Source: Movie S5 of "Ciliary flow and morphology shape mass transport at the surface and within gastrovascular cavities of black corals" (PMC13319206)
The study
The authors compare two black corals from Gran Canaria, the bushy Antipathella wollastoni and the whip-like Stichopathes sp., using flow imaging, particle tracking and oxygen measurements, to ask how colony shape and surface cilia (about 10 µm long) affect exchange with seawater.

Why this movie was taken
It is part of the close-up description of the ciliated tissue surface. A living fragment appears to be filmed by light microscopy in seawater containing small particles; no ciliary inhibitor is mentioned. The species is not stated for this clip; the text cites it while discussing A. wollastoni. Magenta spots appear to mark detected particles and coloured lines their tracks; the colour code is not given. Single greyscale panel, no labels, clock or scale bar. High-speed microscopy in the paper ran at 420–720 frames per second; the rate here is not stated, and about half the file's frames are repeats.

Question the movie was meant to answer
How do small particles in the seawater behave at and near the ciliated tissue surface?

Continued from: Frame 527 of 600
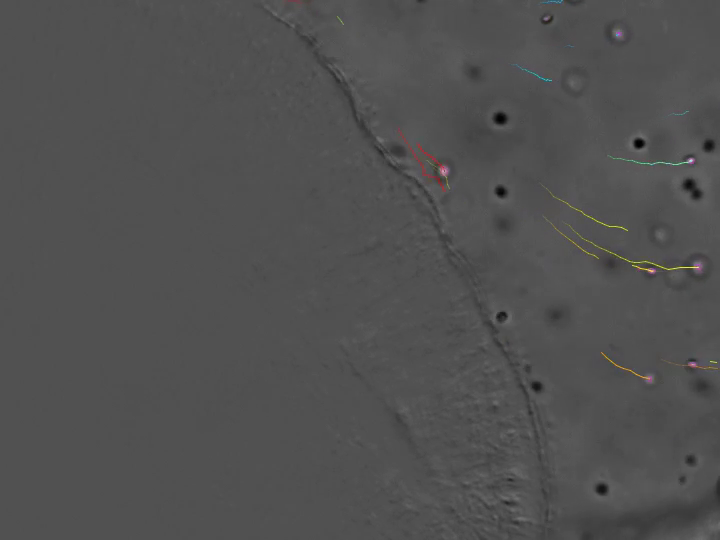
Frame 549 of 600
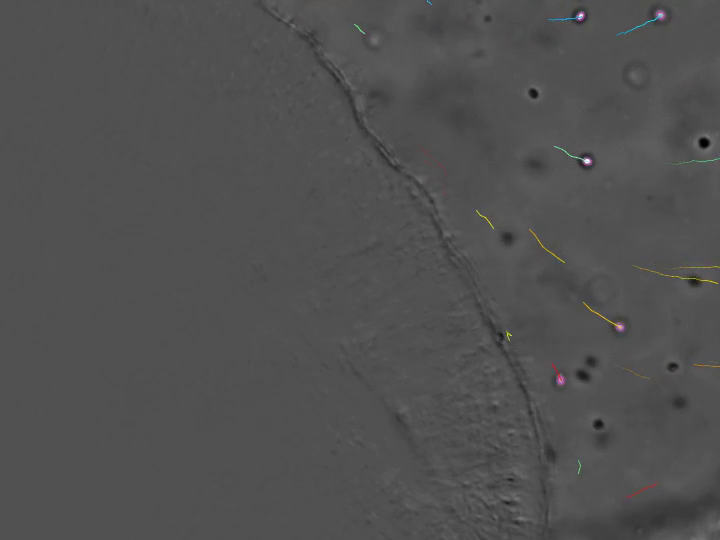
The ciliary layer carries its particle back downstream and returns it to the epithelium. The particle that had stepped out to mid-layer drifts downstream, wavering in and out among the cilia, brightens about halfway out and then settles against the edge, where it barely moves for the last several moments. If it is the same particle, it has run upstream at the base of the layer, downstream in its outer part and back inward, a small loop within the cilia. A second dark particle appears beside it and is swept well downstream and outward in a few frames. Cilia, mucus or the slow layer near the epithelium could hold the first one; neither entry into tissue nor ingestion is visible.

Beyond the edge, four particles followed throughout show speed declining with distance. The one passing closest to the middle tissue covers about two and a half times the path of the outermost, with the other two in between, as expected from surface ciliary drive. The inner ones brighten and fade to rings sooner, supporting faster movement through depth there. Beyond the upper tissue, an outer particle still bends upstream, so the turning flow persists without visible return to the tissue.

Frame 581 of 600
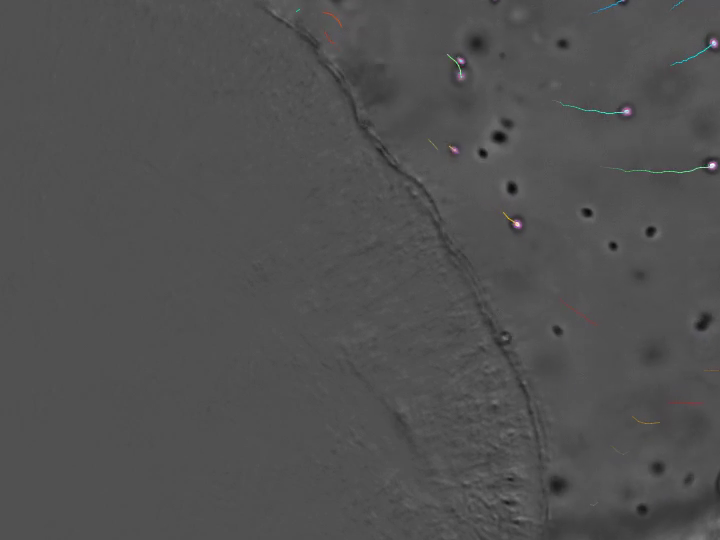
The epithelial surface layer keeps hold of its particle while the water just beyond streams by. The particle on the lower-middle edge barely shifts throughout, whereas late on a neighbour just outside covers more than ten times its distance in one step. It turns from dark to a bright-centred ring, so it probably moves slightly in depth or rocks among cilia or mucus. Its track fades although the particle remains, so a lost track need not mean release. Neither ingestion nor lasting adhesion is shown.

Farther out, what looks like a two-particle clump turns steadily as it drifts, its outer end swinging upstream. Faster water on its tissue side would rotate it that way, giving independent evidence of the shear expected from ciliary drive, though two unattached particles in different layers could look similar.

A fresh load spreads from the upper tissue along the usual route, and several outer paths still level off or bend upstream. The circulation appears unchanged, with no visible return to the tissue.

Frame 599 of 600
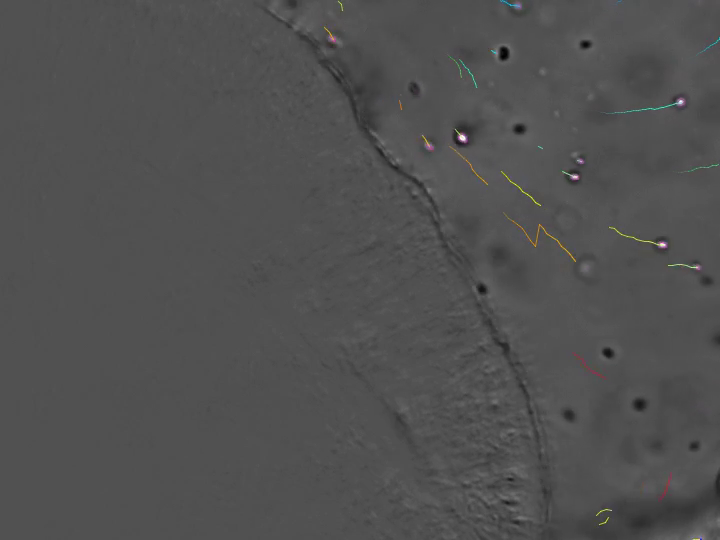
The ciliated epithelium ends the movie still driving its stream, while the fate of the particle it held becomes uncertain. The bright-centred ring on the lower-middle edge disappears early, leaving only a small dark thickening near the same spot. The particle may have shifted in depth among cilia or mucus, or slipped away unseen; lasting adhesion and uptake both remain unproven. A dark particle lies on the edge slightly upstream at the end, too recently to separate contact from overlap.

Beyond the edge, tracked particles off the middle tissue move about twice as far per interval as an outer one that bends upstream, with another at intermediate speed. A dark pair sharpens into bright spots while keeping its spacing and almost its orientation, so shear across it must be weak or the two are linked. Fresh particles again leave the upper edge along the usual route.

Across the movie, sustained surface-driven exchange is well supported, with ciliary drive its likeliest cause; return of the turning flow to the tissue was never seen.

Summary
The coral's beating cilia keep seawater moving along the outer epithelium and then away into open water. A band just outside the tissue flickers throughout, about once every six to seven frames, while the tissue itself does not; single strokes are not resolved. The current is established by frame 77 and holds its course and speed to frame 599 while the particle supply varies. It roughly doubles in speed from the upper to the middle tissue. Across the stream, particles often creep inside the ciliary band, move fastest about two band-widths off the edge, and fall to between a third and a half of that speed by eight to ten band-widths. This fits drag from a moving surface better than flow past a passive wall. Particles also cross focus in a repeated order (frame 239), so the stream is three-dimensional, and outer paths bend upstream into a broad turning flow. At the surface, particles stall and leave (frames 183–221, 255–297, 361–387). One crosses the ciliary layer, creeps upstream at its base, steps outward, returns downstream and settles again (frames 474–549), staying through frame 581 before its fate becomes uncertain. Neither ingestion nor return of the outer flow to the tissue was seen.

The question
The movie answers this well for transport and partly for contact. Near the surface, particles slide along the epithelium, speed up, turn outward and slow with distance. Inside the ciliary layer they may stall for ten to twenty-five frames or longer, creep, or run backward, and most then leave; depth overlap and uncertain identities limit these cases. Capture is not shown. Ciliary drive is strongly suggested by the flicker, but no inhibited tissue is shown and chamber flow could contribute; in a reef coral, arresting the cilia removed the near-surface vortices (PMC7200650), and surface currents along the stalk are known in other black corals (PMC13111671). Without a scale or known frame rate, absolute speeds and beat frequency cannot be given. Broken or wrongly linked tracks poorly represent the fastest near-surface water. Oxygen exchange was not measured.

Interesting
First, the ciliary layer may hold its own small circulation: backward near the epithelium, forward nearer the tips (frames 474–549). The stripes in the ciliary flicker also travel mostly upstream, opposite to the water, as recovery strokes or an antiplectic metachronal wave would. It could lengthen particle contact and aid feeding. Confidence is moderate for the upstream stripes and for one looping particle, low for a general rule; high-speed, depth-resolved imaging of single cilia, plus mucus removal, would test it.

Second, outer water turns back upstream (most clearly frames 337–467). An eddy could mix water widely or recycle depleted water. The turn is fairly certain, but a second, blurred surface lies where the stream bends outward, so geometry may shape it. Changing chamber size and fragment position, inhibiting cilia and mapping oxygen would separate the causes.

Third, the tissue edge and interior streaks change steadily from mostly bright (frame 1) through faint (about 361) to mostly dark (599), averaging to almost nothing. That is what subtraction of a time-averaged background leaves when tissue or focus shifts slowly, not a sign of beating. The blurred second surface fades and reverses in step, which favours drift of the whole view over contraction. Raw images with fixed reference marks would decide.

